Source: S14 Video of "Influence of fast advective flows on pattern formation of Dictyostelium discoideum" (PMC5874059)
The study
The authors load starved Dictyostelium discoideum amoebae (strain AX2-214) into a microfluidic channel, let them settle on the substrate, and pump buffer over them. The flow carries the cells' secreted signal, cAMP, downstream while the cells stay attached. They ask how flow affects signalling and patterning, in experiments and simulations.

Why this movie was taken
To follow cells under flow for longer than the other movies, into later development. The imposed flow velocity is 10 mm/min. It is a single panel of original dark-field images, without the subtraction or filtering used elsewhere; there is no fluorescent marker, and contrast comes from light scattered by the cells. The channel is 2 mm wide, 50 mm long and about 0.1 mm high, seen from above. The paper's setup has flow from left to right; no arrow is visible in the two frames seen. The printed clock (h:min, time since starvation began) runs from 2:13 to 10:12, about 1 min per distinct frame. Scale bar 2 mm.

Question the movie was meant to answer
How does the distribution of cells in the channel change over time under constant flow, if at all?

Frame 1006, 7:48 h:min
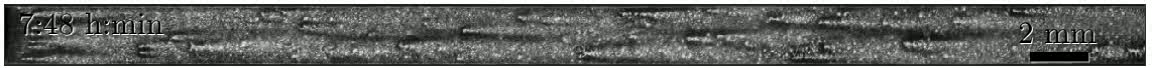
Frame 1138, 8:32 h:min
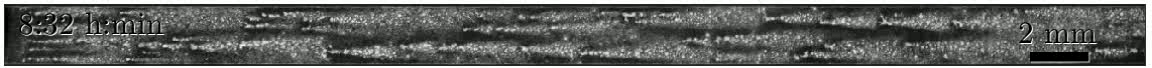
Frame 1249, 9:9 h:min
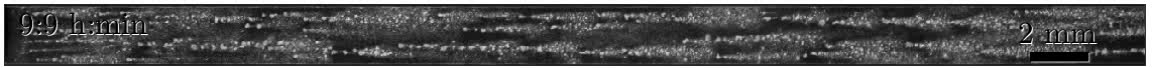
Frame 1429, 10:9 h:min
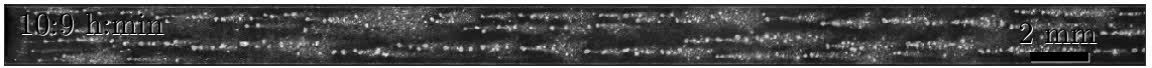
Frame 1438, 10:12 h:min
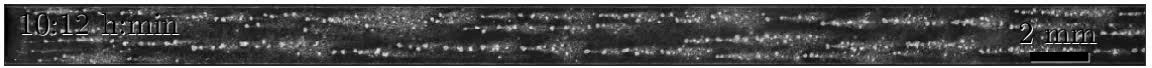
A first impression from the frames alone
Rows add new clumps at their upstream end, so aggregation advances against the flow faster than cells crawl. Seen: the upstream limit of one row moves in steps from about 8.8 mm (8:09) to about 8.3 mm (8:32) and about 7.2 mm (9:03), while earlier beads stay put. Another row seems to begin farther upstream by 9:03-9:31 than at 8:32. That is an average of roughly 30 µm/min, against about 10 µm/min for crawling. The notes treat two steps separately as local condensation; their common direction is unexplained. Inference: a recruitment front may spread upstream by cell-to-cell relay through the slow layer at the substrate, or cells just upstream may pile against a row and condense. The average is still some ten times slower than ordinary relay waves, so it may reflect a fixed number of pulses needed per new clump.

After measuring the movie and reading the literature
Clump rows show no general upstream growth
In one movie of amoebae aggregating under flowing buffer, new clump rows start downstream of older neighbours at least as often as upstream (203 pairs against 154), so the upstream sequence noticed in one place is not a general rule, although faint dark bands do creep against the flow before and during clumping.

Two tests come first because they limit everything else. No second movie shows this stage at channel scale (0 of 4 opened), so repetition and dependence on flow speed are untested. And the test of whether aggregation advances upstream came out against it.

The first reader saw a row of Dictyostelium clumps lengthen upstream. The sequence exists only loosely. Ends appear near 8.9, 8.3 and then 7.3 mm, but the first two lie about 0.4 mm apart across the channel, and the last is the edge of a stretch from 7.2 to 8.1 mm that brightens together from about 8:38. A site at 5.6 mm follows within minutes and one between, at 6.5 mm, half an hour later. In the same lane five ends form downstream of 8.9 mm over the same period. The possible second case, near 15 mm, is a single jump of about 3 mm.

Across the channel I followed 145 row ends. They stay put, with a median drift of 0.4 µm/min. New ends lie upstream of older neighbours in 154 pairs and downstream in 203. The upstream share is below one half in all nine window sizes, significantly in four. Pairs overlap, so I claim no downstream rule, only that an upstream surplus is missing. Timing of 362 beads agrees within noise. Planted order shows that a ratchet in every place would be obvious and one in half of them visible, but one in a quarter would be missed. I infer local condensation, in line with the paper's remark that cells upstream of a centre aggregate randomly. Why patches condense when they do is untested.

Something else does run upstream. From about 6:40 to 8:20 dark bands creep against the flow: of 125 tracks, 41 shift upstream by more than 0.5 mm, 11 downstream and 73 neither, some bands being counted in more than one lane. Upstream slopes outnumber downstream ones 33% to 4% at 6.8-7.4 h, are balanced before 6.2 h, and reverse on mirroring. The bias is absent in S1, S4 and S5, all earlier in development. Most are too fast for crawling. Relay through slow fluid at the substrate is an inference: a channel-flow model has upstream waves led by the near-wall layer, but carried downstream in fast flow. Tilted transverse fronts and a change in pumping remain possible.

These bands do not visibly place the clumps. One dark pulse precedes the 7.2-8.1 mm block, yet end points of 34 bands lie no nearer to new row ends than chance in any of three windows. A recruitment front is therefore not supported, though not excluded in a few places.

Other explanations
(1) Upstream recruitment front that sets the beads, about 12%. For: creeping bands cross the flagged stretch (for example 8.1 to 7.1 mm at 8:16-8:23) and a dark pulse at 7.3-8.1 mm about 8:35 precedes that block. Against: no upstream surplus of row ends; end points of 34 upstream bands are no closer to new row ends than shifted positions, 3 of 3 windows (p=0.81, 0.28, 0.36). The flow-speed test the reader proposed cannot be run: no other movie reaches this stage at channel scale.
(2) Cells piling against a row from upstream, about 5%. For: nothing measured. Against: the 7.2-8.1 mm block condenses together; the paper says only cells downstream of a centre orient. Single cells are not resolved, so it is not directly tested.
(3) Existing clumps moving upstream. Against: row ends move a median -0.4 µm/min where about 30 is needed. Excluded.
(4) Artefact of flow or light, about 5%. For: the inlet edge brightens and mean brightness dips at 8:34-8:42, about when the block appears. Against: no image drift; row ends start at many times from 7:10 to 9:45.
Rivals for the creeping bands: tilted transverse fronts give a false axial speed in a lane plot (likely for those above 200 µm/min); V-noses seen in 2D frames speak against this for some slower ones, but noses were not tracked in 2D. A fall in pump flow cannot be measured here. Cells crawling or leaving could add part of the slow slopes.

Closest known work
Nearest: PMC5874059 (opened; source). Same movie; cones, aligned streams, random aggregation upstream. What is left as new is only the count showing no upstream surplus and the description of creeping bands. PMC2636873 (passages opened): FitzHugh-Nagumo model in channel flow; upstream waves led by the near-wall layer, moving against slow flow but nearly still or carried downstream in fast flow. This supports a near-wall route by analogy and also speaks against real upstream progress at high flow. PMC9883515 (passages opened): Min protein waves travel upstream under bulk flow; different chemistry and mechanism. PMC6408547 (passages opened): model in which centres form spontaneously where cells are dense; no flow-direction result. Not opened, known by citation only: the paper's Ref. 35, Gholami 2015, Vidal-Henriquez 2017, Eckstein 2020.

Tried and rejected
Bead-onset order over 362 beads: no upstream bias; half-height onsets are noisy, so row ends were used as a second test. Onset against distance from inlet: r=0.10. Band end points against new row ends: no link in 3 of 3 windows. Band tracking before 6:00 gave no tracks at that threshold, so it is not a control for direction; the slope statistic was used. S15 kymograph: mounds roughly fixed after about 9 h, too few to order. Tests not run: 2D tracking of noses, aggregation at another flow speed (no such movie), pump flow over time.

